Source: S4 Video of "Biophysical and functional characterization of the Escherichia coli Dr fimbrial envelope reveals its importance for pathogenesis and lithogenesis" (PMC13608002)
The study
The authors ask how Dr fimbriae, thin protein fibres on the cell surface, affect the physical properties of E. coli and its behaviour towards surfaces, kidney stone minerals and phages. They compare a laboratory strain without type 1 fimbriae (AAEC191A) carrying a plasmid for Dr fimbriae (Dr+) with the same strain carrying an empty plasmid (Dr-).

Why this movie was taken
It belongs to the tests in artificial urine (pH 5.7) containing stone minerals. Only Dr+ bacteria are shown, with calcium oxalate monohydrate crystals (0.05% w/v), after 2 h of static incubation at 37 °C. Phase contrast, 20x objective, no fluorescent marker. The four panels are four independent experiments under the same condition. The caption states 10 s of recording at 0.1 s intervals; the file has about 150 frames, so the exact frame timing is unsure. No clock is printed. Scale bars 50 µm.

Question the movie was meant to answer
How are Dr+ bacteria distributed relative to calcium oxalate crystals in artificial urine, and what, if anything, moves during the recording?

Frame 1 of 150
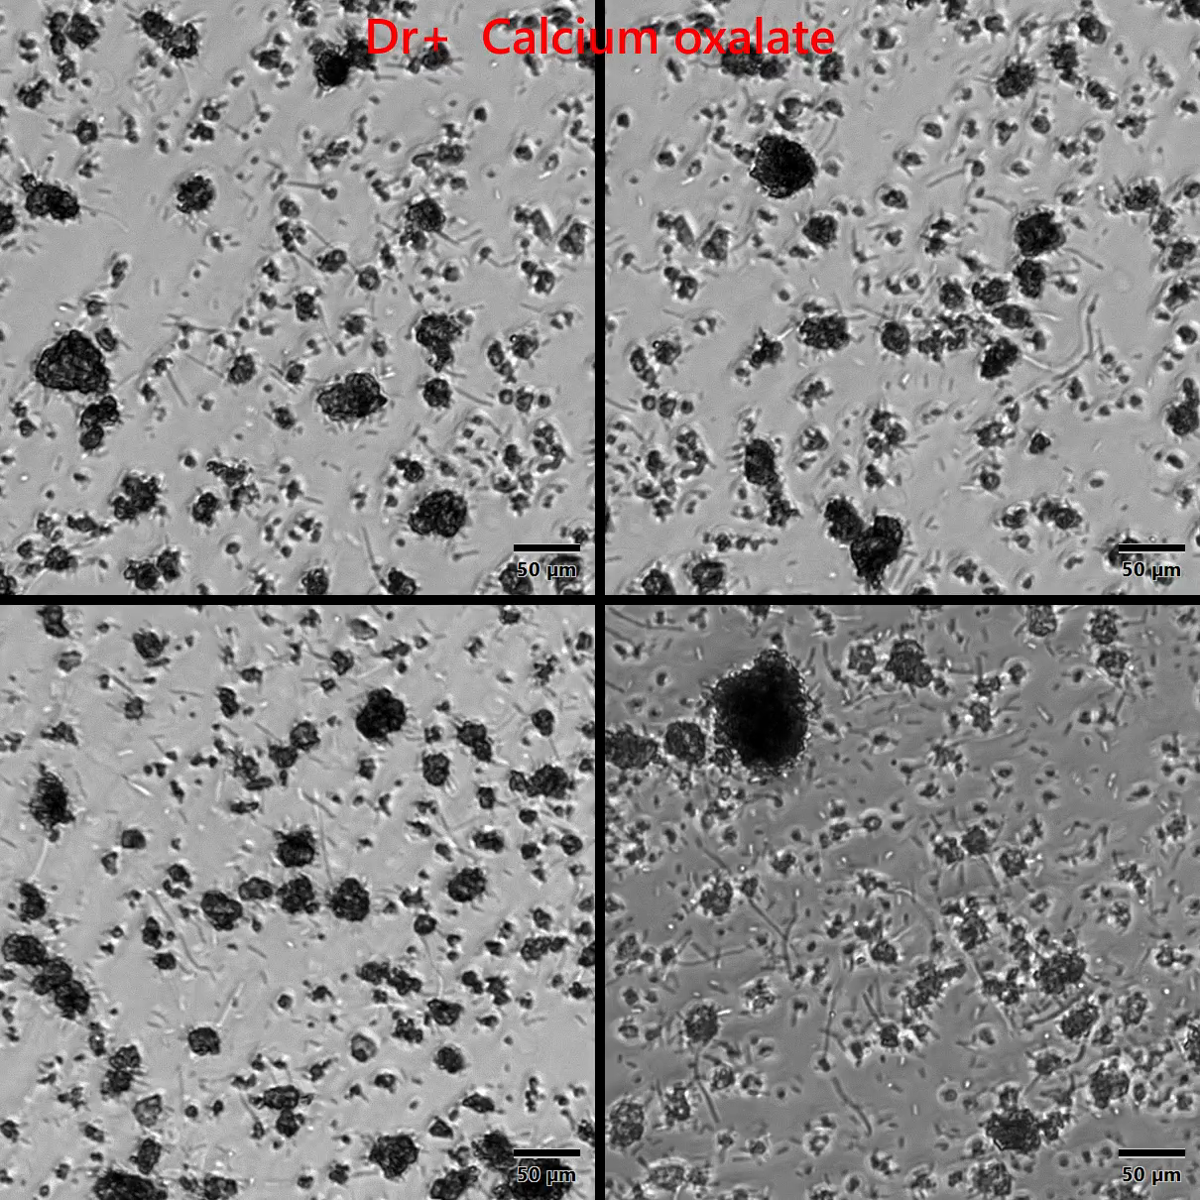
The system pairs E. coli with the commonest kidney stone mineral, calcium oxalate monohydrate, in acidic artificial urine. These bacteria build Dr fimbriae, fine protein fibres made of DraE subunits exported through a chaperone-usher pathway. In other work these fibres bind host receptors such as CD55 and type IV collagen (PMC2685729), and E. coli gathers around this mineral (PMC4598009); whether the fibres hold mineral is the open question. The strain lacks type 1 fimbriae, which removes one major adhesin.

After 2 h, rods fringe many of the crystal clumps in all four fields, often projecting outward as if held at one end, while many others lie singly between them. Some cells form threads tens of micrometres long, probably undivided filaments or unseparated chains. The first two fields share about a fifth of their area, so they are neighbouring views of one preparation rather than independent experiments. By the printed bar a single rod is about 9 µm long and 3 µm wide, roughly three times normal, so body lengths are safer than micrometres here.

Motion will help: bound cells should stay or pivot, drifting cells jitter, and flagellated swimmers travel. Without Dr- cells in this movie, binding cannot be assigned to the fimbriae.

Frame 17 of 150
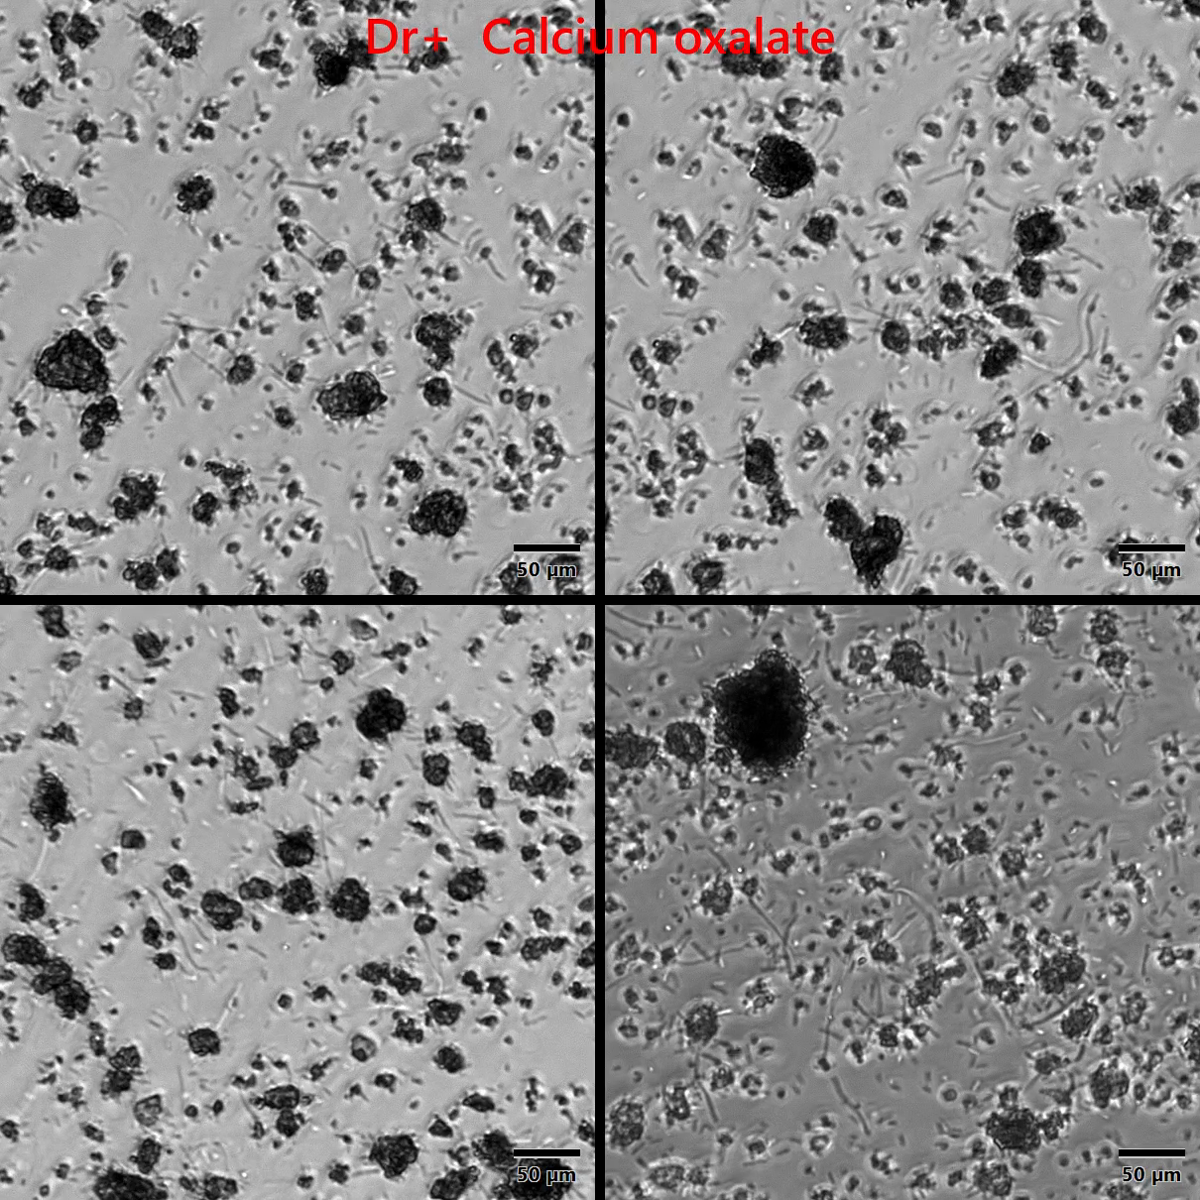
The bacteria hold on to the mineral while pivoting on it, and a few crystals move with their load. Most crystals and fringe sites stay put over this 1.1 s. On one small clump in the second field, however, a projecting rod swings through tens of degrees from one moment to the next while its base stays in place. That is what a cell held near one end should do, and it favours attachment over chance proximity. In the first field, a long thread rooted on a crystal starts a slow sweep about its root.

A small minority of crystals rock by about 1 µm in the first and third fields. Such heavy grains should jitter less than that by thermal motion in this time, so cells or threads tugging on them are a possible cause.

Most free rods only jitter, but not all. In the second field one cell weaves between crystals at roughly 18 µm per second, about two body lengths, a directed path that suggests slow swimming rather than diffusion.

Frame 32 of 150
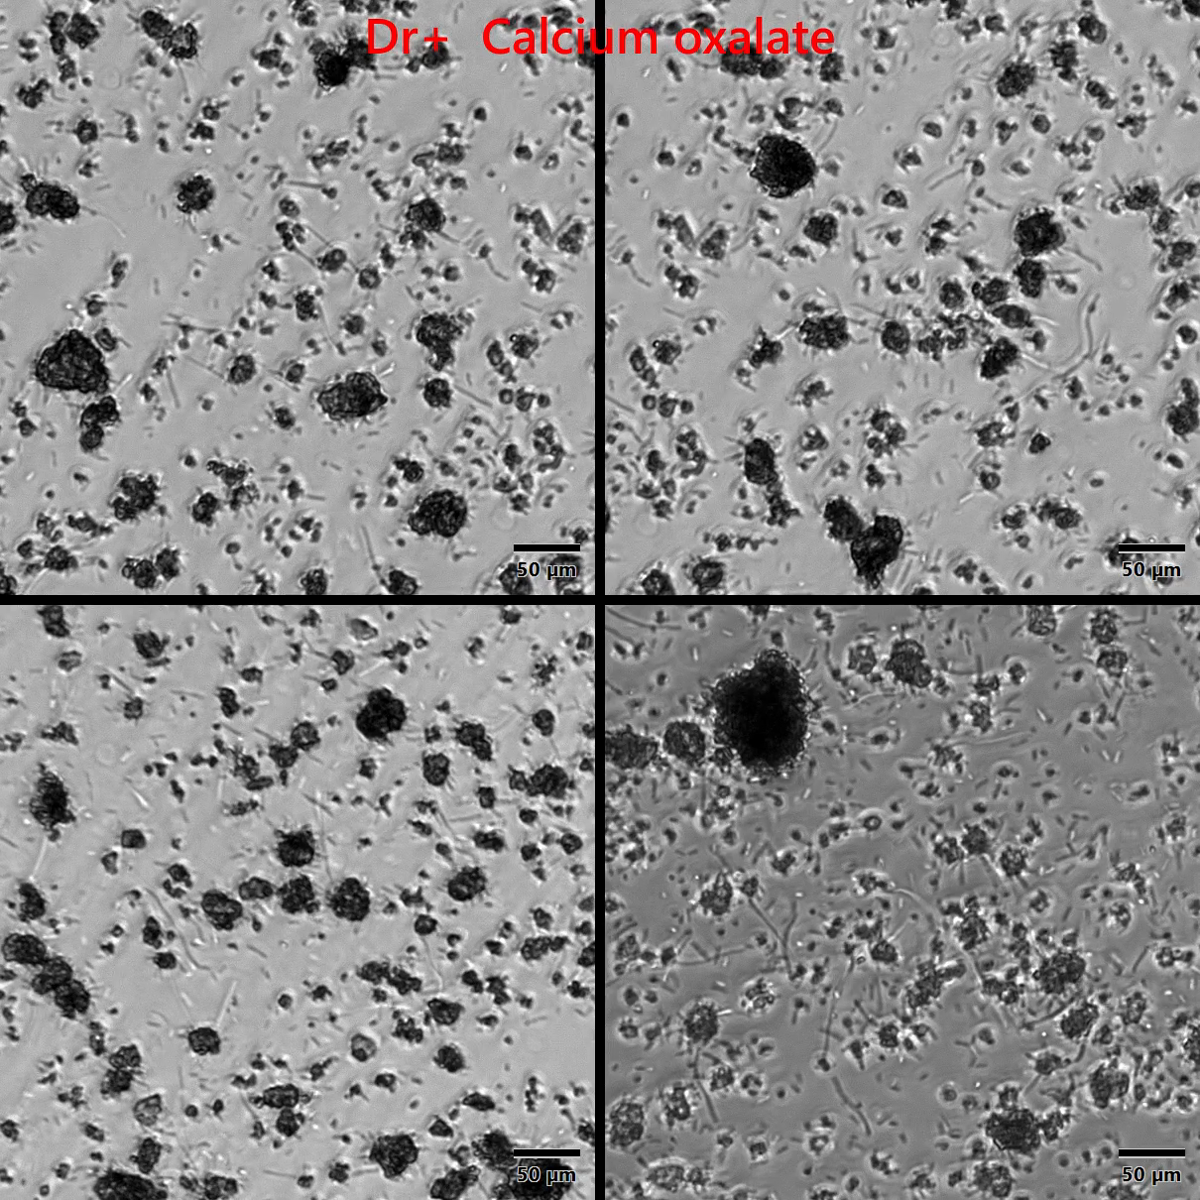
The fringe keeps its sites for another second, but its free ends and some of its mineral keep moving. The rod on the small clump in the second field goes on swinging about a fixed base. The long thread on a crystal in the first field has now turned by roughly 13 degrees since the start, so it is anchored at one end and loose along the rest. In the fourth field another long thread bends, again as a loose segment would.

A few clumps in the first and third fields shift or tilt by 1 to 2 µm, while their neighbours stay still, so this is local and not movement of the whole view. One small crystal in the third field shifts early in the interval and then rests, as if briefly pulled and released; what pulled it is not visible.

The travelling cell in the second field passes a small crystal and moves on without staying. Contact with mineral therefore does not always lead to lasting attachment.

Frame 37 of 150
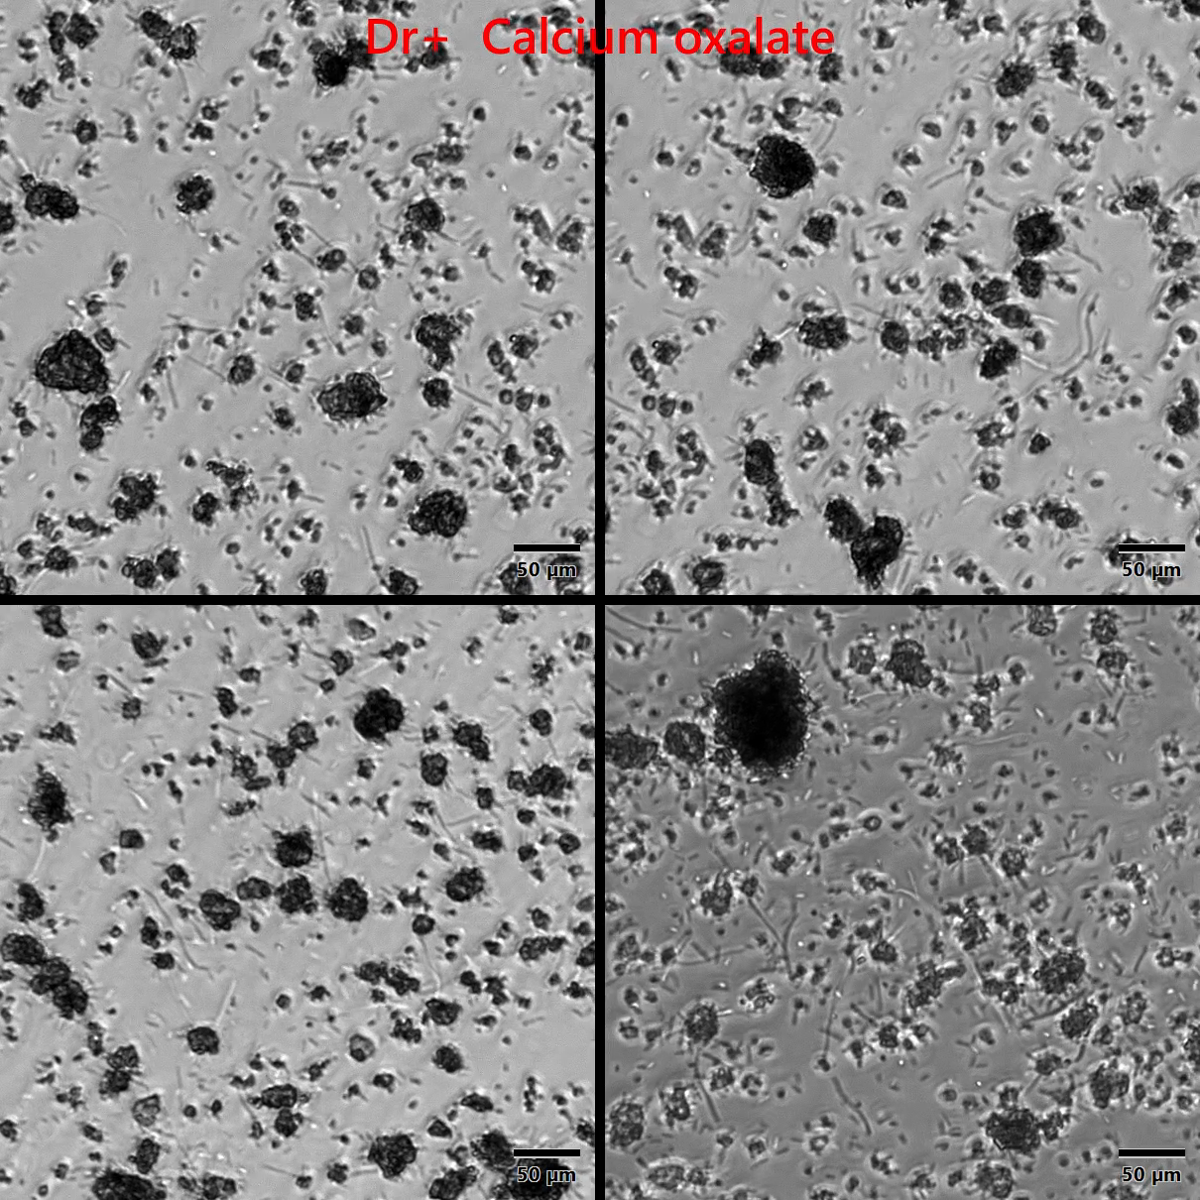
A swimming bacterium crosses the third field during this third of a second. A small cell, first in open fluid, heads along a nearly straight path toward a small crystal between two larger clumps, in steps of several micrometres each tenth of a second. By the scale bar that is about 50 µm per second, or five to six body lengths. Diffusion cannot produce it, and because rods around it stay put, neither can flow. Most other free rods remain nearly still, so swimmers are a minority.

The fringing rods keep their sites, and the anchored thread in the first field continues its slow sweep. In the latest frame the crystals, fringe and neighbouring rods of the third field all sit about 1.4 µm to one side; because heavy mineral and light cells move alike, this is a jolt of stage or camera and not bacteria pushing crystals.

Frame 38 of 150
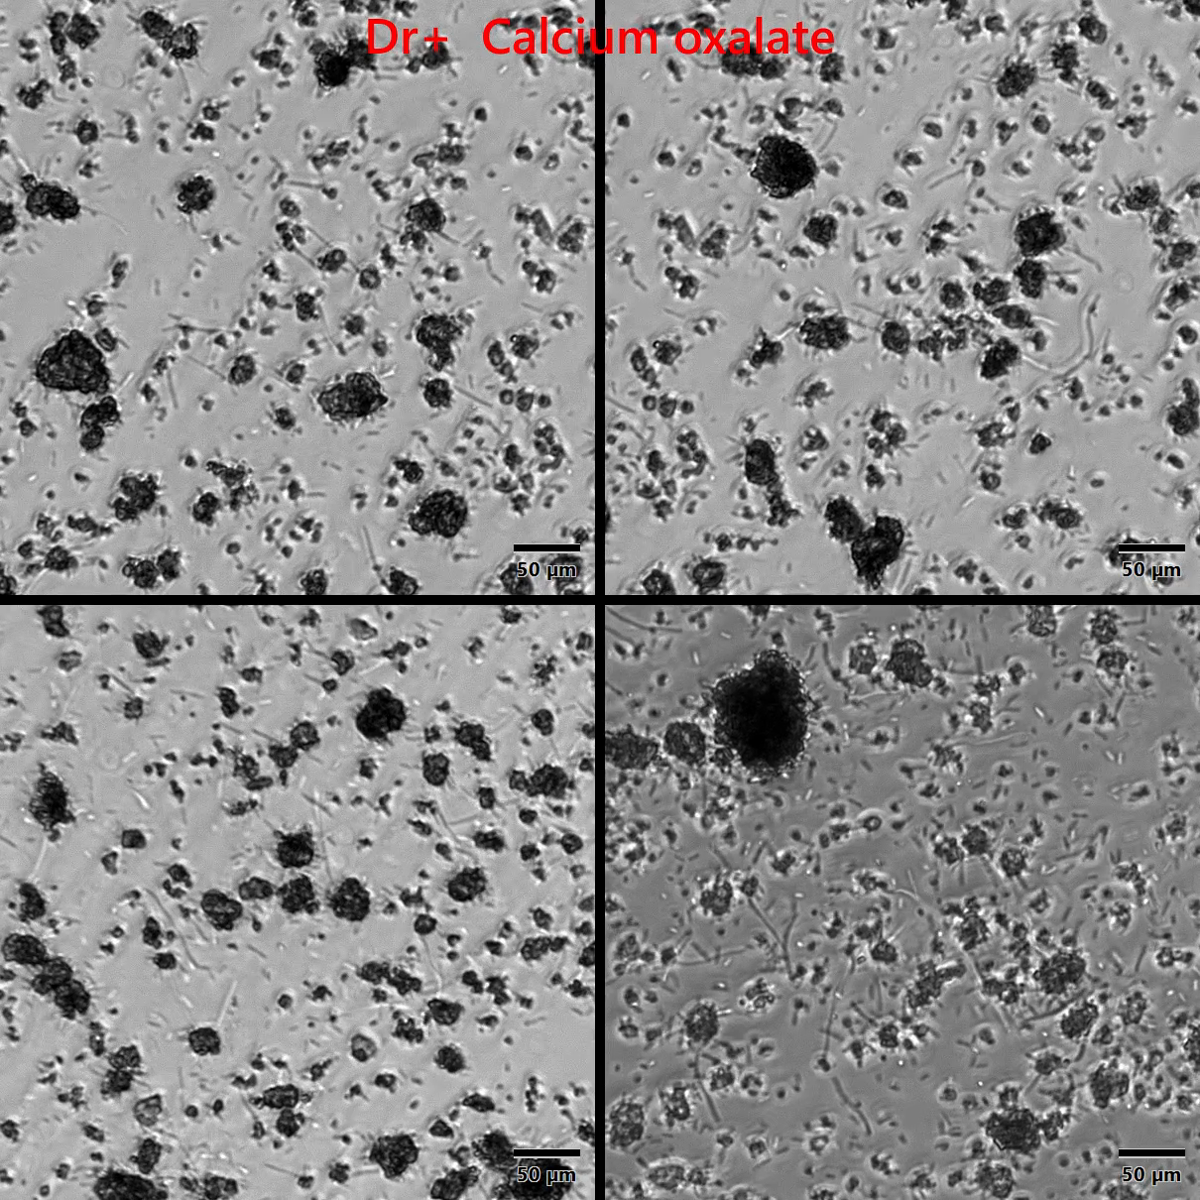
The bacteria and crystals keep the same arrangement across this single recorded step of about a tenth of a second. In the third field, mineral, fringe, threads and free rods all return together by about 1.4 µm to where they were before; the first two fields return by about 0.5 µm and the fourth does not move. The displacement therefore lasted one recorded image and reversed, as a knock to the stage or camera would. Flow would have carried light cells farther than mineral and would not bring both back, so this says nothing about attachment strength.

The swimmer in the third field is now close beside the small crystal it was heading for. The interval is too short to show whether it touches or binds.

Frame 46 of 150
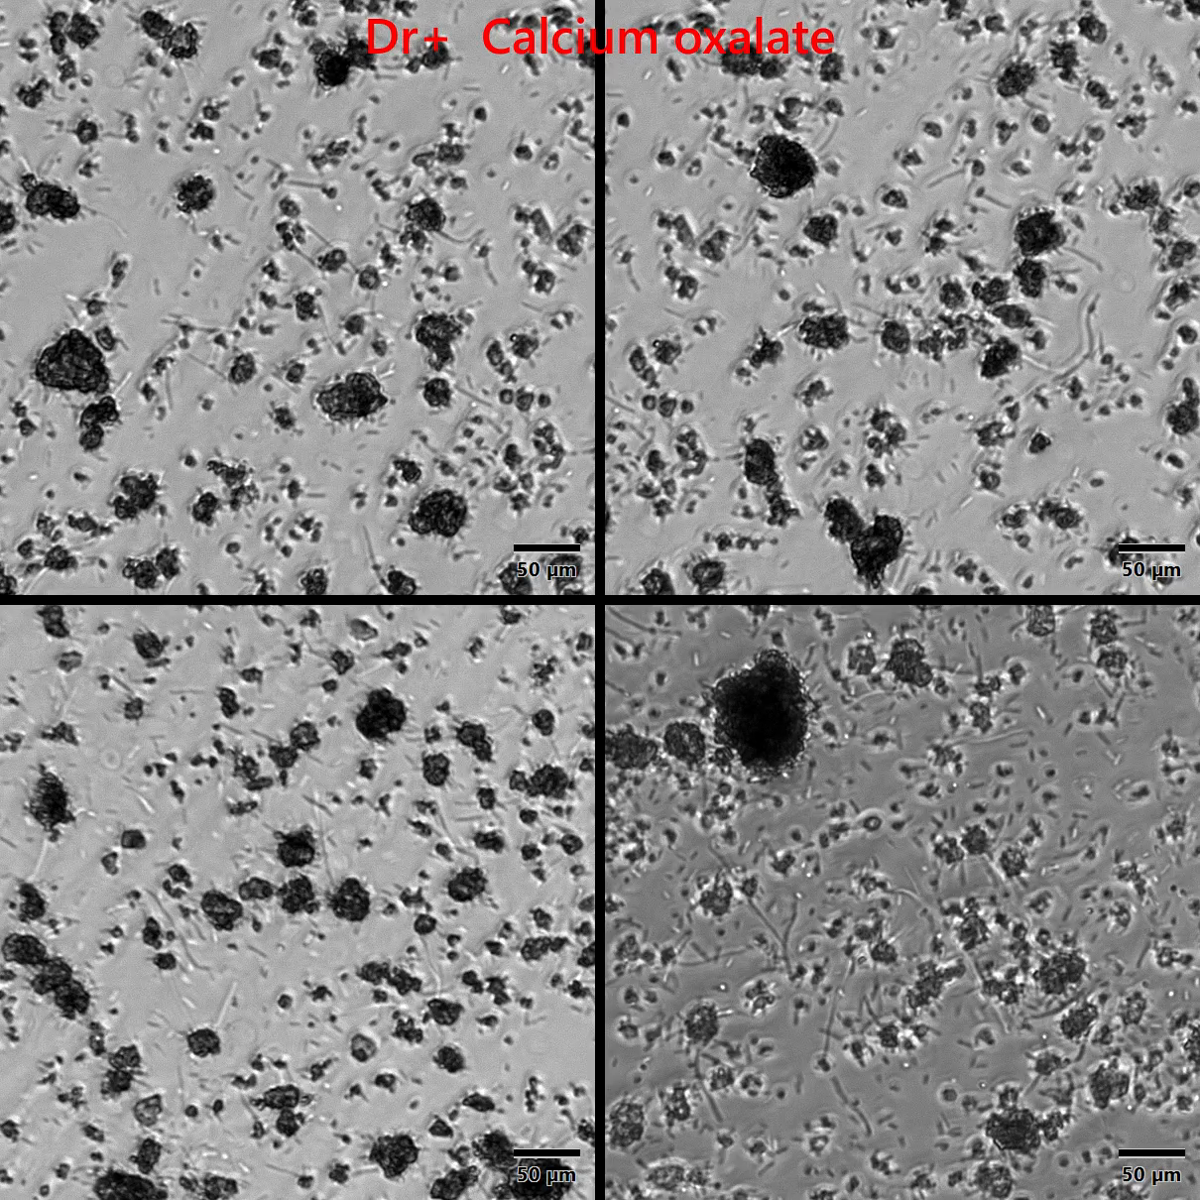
The swimmer in the third field passes the small crystal and travels on over this half second, until it is lost among the rods beside a larger clump. It skirts the mineral without stopping, so swimming brings cells to crystals but a single pass need not end in capture.

The attached cells stay where they were. The anchored thread in the first field has turned about 25 degrees from its starting direction and points almost straight away from its crystal; its root has not moved. The projecting rod on the small clump in the second field still pivots. A tether at one end explains both, whether thermal motion or flagella supply the push.

One crystal about 20 µm across by the bar, visible in both overlapping fields, tilts by about 1 µm while its neighbours stay still. The two views show the same motion, so this is real rocking of one grain. The jolt seen just before does not recur.

